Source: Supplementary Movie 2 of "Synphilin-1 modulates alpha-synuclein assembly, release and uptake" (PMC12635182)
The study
The authors co-express two proteins found in Lewy bodies, alpha-synuclein and synphilin-1, in cultured human HEK 293 cells, and study the assemblies they form. Each protein carries one half of the fluorescent protein Venus (VN-Sph1 and aSyn-VC). Neither half glows alone; green appears where the two proteins come together and Venus is rebuilt.

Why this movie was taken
It belongs to a set of live-cell confocal recordings of the bright green bodies, which the authors call inclusions. One green channel, one panel; nothing else is labelled. Scale bar 5 µm. The file has 11 frames; no clock is printed and the frame interval is not stated. By file order this should be a recording of untreated cells, but the file's caption does not say which of three recordings it is. One of the three used cells treated with cycloheximide, which blocks protein synthesis, and that cannot be ruled out here.

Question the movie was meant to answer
How do the green inclusions behave over time in a living cell, in position, shape, size, number and brightness?

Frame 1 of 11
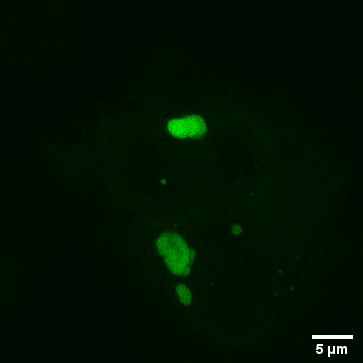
These HEK 293 cells make alpha-synuclein, a small, largely disordered presynaptic protein that binds lipid membranes, together with its partner synphilin-1, and the two proteins gather into inclusions. Venus marks where they have met. In other work, rebuilding a fluorophore of this family locks the pair together essentially irreversibly [PMC6597557], so the signal reports accumulated pairing rather than moment-to-moment binding, and the tag itself may help hold the proteins together.

Most of the detectable paired protein is already concentrated in a few bodies, with only a faint haze in the surrounding cytoplasm. Two large inclusions, each about 5 µm long, sit well apart. A smaller oval body lies just beyond one of them, a round body of about 1 µm lies separately, and several submicron puncta are scattered around. The faint haze outlines two adjoining cell bodies, each with a dimmer interior that is probably its nucleus. The brightest inclusion lies against the upper nucleus, on its outer side; the other large inclusion and the oval body lie beside the lower one. They are therefore probably in two neighbouring cells, although no membrane or nuclear marker proves it.

The brightest inclusion is waisted and the other carries a dimmer side lobe, so they may have formed from smaller bodies that joined without rounding up. A simple liquid droplet would tend to relax to a sphere, but one frame cannot distinguish a gel, a solid, a membrane-bound cluster or overlapping bodies.

The movie will test whether these bodies move, fuse, divide, grow or dissolve.

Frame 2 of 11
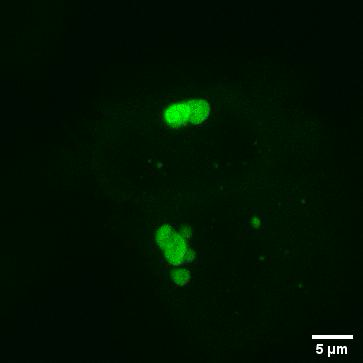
The inclusions are carried and turned within the cytoplasm, and this exposes the large ones as clusters of distinct bodies. The brightest now shows two rounded lobes with a clear difference in Venus signal between them, and it spans slightly more length. The other large inclusion also looks bilobed, with two dimmer bodies at its flank where one lobe was evident before. Rotation or a change of focal depth explains this more simply than division, since no lobe has separated. Lobes that touch without evening out their signal would suggest slow mixing, as in a gel or a membrane-bounded cluster, but they may only overlap in depth.

Most bodies shifted 1–2 µm the same way, so cell or stage drift probably contributes. The small round body also moved about 2 µm sideways, away from the cluster, showing independent motion. The oval neighbour looks rounder, perhaps seen more end-on. The puncta are too sparsely sampled to match, apart from possibly the brightest.

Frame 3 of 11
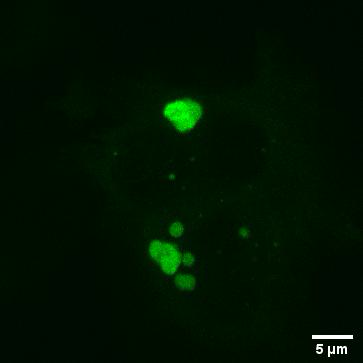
The smaller bodies beside the lower inclusion prove to be separate units that can move independently of it. The upper flank body is now a distinct sphere about 1.8 µm across with a clear gap from the large inclusion, which moved about 1.5 µm the other way. The second flank body barely touches it. They were probably neighbours pressed together or overlapping in depth, so calling them lobes of one cluster went too far, though release of a weakly attached body is possible. Its stronger Venus signal fits moving into focus better than rapid new pairing.

The brightest inclusion has shortened from nearly 6 to under 5 µm and its lobes now differ less in signal. Tumbling, so that the lobes overlap, or partial merging could do this, but its three-cornered outline shows it has not relaxed to a sphere. The oval neighbour is elongated again, supporting rotation. The small round body has moved about 2 µm, now back toward the cluster, so its path is not steadily directed.

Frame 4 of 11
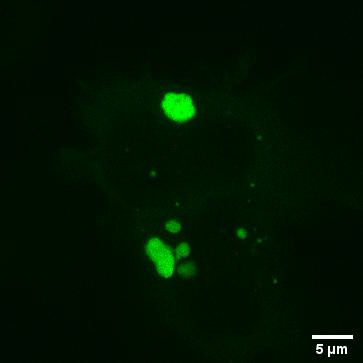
The inclusions keep being jostled and turned while staying separate: the five bodies around the lower cluster and the brightest inclusion are all still present, with no clear fusion or fission. The brightest inclusion has become more compact, about 4.2 by 3.7 µm, and its Venus signal is stronger and more even. Further merging of its lobes could explain the evenness, but so could turning end-on or a different optical slice. Its notched, bumpy edge shows that any rounding is incomplete.

Both large inclusions and the cytoplasmic haze brighten together in this step. Refocusing a single body would not do that, so more paired protein is probably accumulating across the cells, although a change in imaging conditions remains possible.

The lower inclusion now looks like a slim, bent rod about 5.5 µm long. Its side bulge has gone, though no new body of matching size appears, so rotation is likelier than shedding. Its lower two neighbours moved 1–1.5 µm and drew closer together; the oval one also dimmed and blurred, probably by leaving focus.

The small round body barely moved and looks brighter. The brightest punctum, which lies within the outline of the upper cell's presumed nucleus, travelled over 2 µm. That nucleus shifted roughly the same way, so part of the step is probably shared with it.

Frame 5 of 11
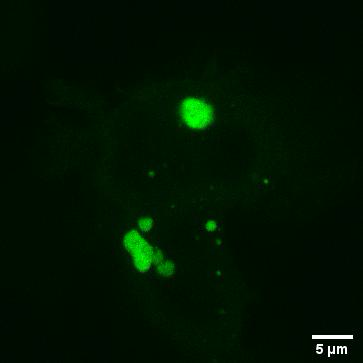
The lower cell pulls in its free margin, and its inclusions travel the same way as that margin. The edge of the haze level with the lower inclusion withdraws by roughly 6–7 µm and opens a cleft between the two cell bodies, while the lower inclusion, its three neighbours and the small round body all move about 2.5–4 µm in the same direction. The brightest inclusion, beside the other nucleus, shifts about 2.3 µm the opposite way, so stage drift alone cannot explain the motion. Retraction or migration of the lower cell probably carries its bodies, while those in the upper cell move independently.

All of these bodies persist, with no clear fusion or fission. The brightest remains compact, about 4 µm across, with a smoother outline. That fits progressive rounding, but its softer edge also allows a change of focus. The lower inclusion still has a waist, so it has not relaxed to a sphere. Beside it, the middle neighbour dims and partly overlaps it while the oval one regains signal, probably through opposite shifts in depth. The small round body looks larger and brighter, so growth or better focus is possible.

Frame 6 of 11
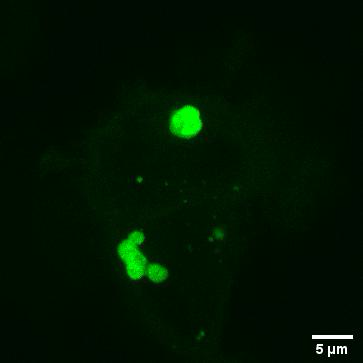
The brightest inclusion is still internally uneven, which weakens the idea that its lobes were mixing and rounding into one drop. It stays about 4 µm across, but a dimmer region again lies against a brighter one and a notch marks its edge. The even signal of the last two frames more likely came from orientation or focus. Parts that keep different levels of paired protein fit a gel-like or packed, multi-part body, though overlap in depth remains possible.

The upper neighbour moved about 2 µm and now touches the lower inclusion, with a neck still visible, so this is contact or overlap rather than proven fusion. The middle neighbour can no longer be resolved. It may be hidden, out of focus or joined to a neighbour; the oval body looks larger and brighter, but refocusing could do that too.

Both large inclusions now move in broadly the same direction, so their opposite motion was not sustained. The small round body goes against them sideways and dims, so its earlier brightening was probably better focus rather than growth.

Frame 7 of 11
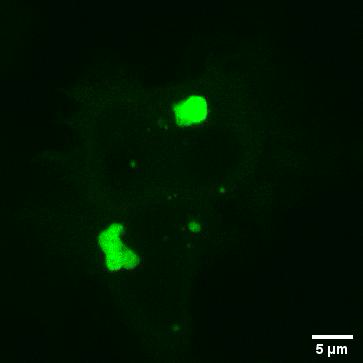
The bodies in the lower group have drawn together into one continuous Venus outline, the strongest candidate for joining so far. The oval neighbour moved about 1 µm closer to the lower inclusion, closing the gap, and the neck to the upper neighbour broadened. Yet the assembly stays branched, and the former oval body remains a dimmer lobe, so docking or overlap in depth is as likely as fusion. If they have joined, they have not relaxed as a runny liquid would.

This group, the small round body and a punctum farther down all travelled roughly 3–4 µm the same way. The lower cell's free margin withdrew nearly 5 µm in that direction and its lower part narrowed to a tail, so the contracting or migrating cell probably carries them. It may also have pressed the bodies together by leaving them less room, although that is a guess.

The brightest inclusion went about 1.5 µm in a different direction. It now looks angular, with a dimmer corner, which again argues against steady rounding. Two faint puncta have appeared near its side facing the nucleus; arrival, shedding and refocusing cannot be told apart. The round body regained brightness, consistent with refocusing.

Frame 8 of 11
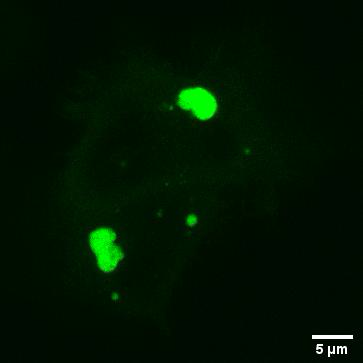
The lower group stays together and becomes more compact, which makes attachment more likely than a chance overlap. The former oval neighbour, a distinct side branch one frame ago, is now only a shoulder, and the Venus signal is nearly even across an outline about 5.5 µm long. Yet a deep indentation persists beneath the upper lobe, so any joining is incomplete. Rotation could also have tucked the branch behind the rest.

The lower cell also withdraws its long tail, shortening by at least 3 µm. A punctum now lies below the lower group. It could be the one that sat in the tail, brought back about 8 µm as the cell drew in, or another entering focus; shedding is not shown.

The brightest inclusion opens into a bean about 5 µm long, with a smaller, slightly dimmer lobe bent against a larger one. Its earlier compact and angular outlines were therefore probably views of a persistent two-part body, as expected if the material resists flow. The faint pair of puncta stays close to it.

The two large inclusions move apart by just over 1 µm each, while the small round body shifts less than 1 µm and brightens, probably through focus.

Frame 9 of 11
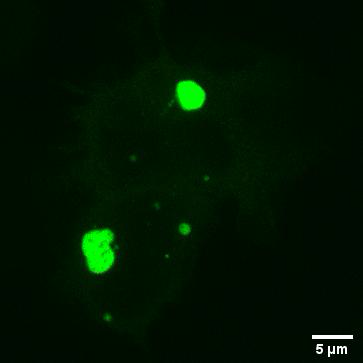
The lower group now shows an interior that is not uniform: small dim pockets interrupt its Venus signal. These pockets could be seams between packed bodies, or spots where vesicles or other material keep the paired proteins out. Either would fit a packed or gel-like assembly better than one well-mixed drop, although a different optical slice probably exposed them. The group stays together, now about 4 µm wide by 5.5 µm long, and keeps the deep notch on the same side, so attachment continues without rounding.

The brightest inclusion closes from a bean into a compact, slightly angular body about 3.6 µm across. It has looked compact before and reopened, so turning end-on or a shift in depth is likelier than merging or loss of material. Its near-maximal signal could hide internal differences.

The small round body shifts about 1.4 µm and dims without shrinking, probably through focus. If matched correctly, the punctum below the lower group moves nearly 3 µm farther down while the group moves under 1 µm, so it is not carried rigidly with it.

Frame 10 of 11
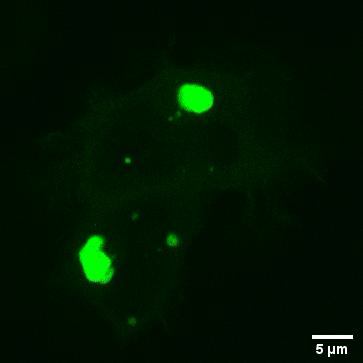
The lower inclusion group turns or flexes as one attached assembly and still shows its multi-part build. Its upper lobe now projects as a narrower finger above a wider notch, and a dimmer lobe, perhaps the former oval neighbour, reappears at its lower edge behind a faint seam. The whole is about 6 µm long, so there is still no sign of rounding. The dim pockets of the last frame are gone. They may have been features of one optical slice, so they are weak evidence about internal structure, though near-maximal Venus signal could also hide them.

The brightest inclusion lengthens again, to about 4.3 by 3.6 µm, as expected from a tumbling, elongated body rather than growth. The two tiny puncta beside it, seen near the same nuclear side for the last few frames, are now clearly resolved. They have kept close to it as it moved, so they are probably tethered to it or confined in the same pocket of cytoplasm, and neither has visibly joined it.

The small round body moves about 2 µm and the lowest punctum, if matched correctly, about 3 µm sideways, while the large group moves about 1 µm. Neither is carried rigidly with that group.

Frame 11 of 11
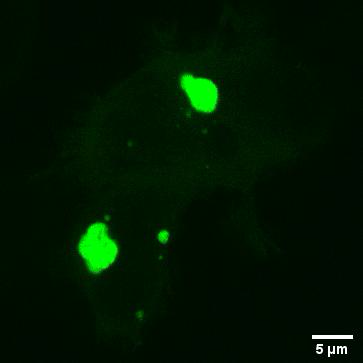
The brightest inclusion again reveals a multi-part body: a knob about 1.5 µm wide juts from its larger lobe, stretching it to about 5.6 µm. The knob stays broadly joined, and only tiny puncta were nearby beforehand, so a turned lobe is likelier than budding or capture of another body.

The lower group moves about 1.5 µm and presents a broader face, nearly 5 by 6 µm, probably by turning, though growth cannot be excluded. Its notch persists, and a dim streak near the upper lobe makes internal seams or excluded material more credible than I allowed last time. A punctum now sits close to that lobe. It may have approached from about 3.5 µm away, but it has not joined.

The round body shifts about 1 µm and reaches its brightest. Its width has held near 1.3 µm for three frames, against about 1.1 µm early on, so slow growth now competes with focus as an explanation. Across the movie the cytoplasmic haze climbs almost steadily, by nearly half, and the large inclusions brighten with it, so paired protein is probably still accumulating.

Both large inclusions persist and move without dissolving or rounding. The lower bodies' apparent joining suggests stable attachment in a poorly flowing material, but fusion remains unproven.

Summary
These HEK 293 cells concentrate paired alpha-synuclein and synphilin-1 into a few large inclusions, leaving faint Venus haze and small puncta elsewhere. With no printed clock or frame interval, only frame order can be given. The haze outlines two adjoining cell bodies, each with a dim, probably nuclear interior. In frame 1, two inclusions about 5 µm long dominate, one beside each presumed nucleus. By frame 4, three smaller bodies lie separately beside the lower one; they approach in frames 6–7, and a single lobed assembly persists through frame 11. The brightest inclusion alternates between compact and bilobed views, ending with a broadly joined knob, probably because a multi-part body is tumbling. Neither large inclusion rounds up or dissolves, which fits a poorly flowing or packed material.

From first to last frame, the lower group and small round body each travel about 9 µm the same way, while the brightest inclusion moves about 4.5 µm in another direction. Meanwhile the lower cell narrows: its free margin withdraws roughly 20 µm in the direction its inclusions move, and its tail shortens (frames 4–8). Retraction or migration of that cell probably carries the lower bodies.

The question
The movie answers partly. Position changes clearly throughout (compare frames 1, 6 and 11). Shape changes repeatedly (4, 9, 11), but turning and focus contribute. Resolved large bodies become fewer as the lower group goes from four units in frame 4 to one outline by frame 9; docking or fusion is likely, but depth overlap remains possible. No division or complete dissolution is evident. The group's final area roughly matches its earlier parts combined, so clear growth in size is not shown there; the small round body may have widened slightly, from about 1.1 to 1.3 µm. Brightness does rise: haze climbs almost steadily by nearly half, and summed Venus at least doubles in both large inclusions, an underestimate because they approach saturation. Focus on single bodies cannot explain a shared rise, though imaging conditions are undocumented.

The treatment is not proven. In the next supplementary movie a large body parts into two and small bodies merge, which best matches the caption for cycloheximide; nothing here flows like that, so these cells are probably untreated.

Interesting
1. The lower bodies associate without rounding, and a notch persists (frames 6–11). Adhesive gels, solids or membrane-bounded clusters could behave this way. Attachment is moderately certain; fusion is not. Fast z-stacks, half-inclusion photobleaching and correlative electron microscopy would distinguish them.

2. The bodies come together while their cell retracts, and the small round body keeps roughly 8 µm from the group in frames 1 and 11. Shared cytoplasm or a cytoskeletal scaffold may carry both, and crowding may help the bodies meet. The retraction and shared net movement are fairly certain; a causal link is not. Membrane, nuclear and microtubule labels, with acute actin or microtubule disruption, could test this.

3. Venus brightens in both large inclusions, the round body and the haze. Continued pairing, delayed fluorophore maturation or, for the inclusions, recruitment of already paired protein could contribute; recruitment alone would not also raise the haze, and near-irreversible Venus [PMC6597557] favours accumulation. The rise is fairly certain, its cause is not. Unsaturated volumetric imaging with a separately tagged synphilin-1, with and without cycloheximide, would separate recruitment from new synthesis; photoconversion of existing protein would track its exchange.

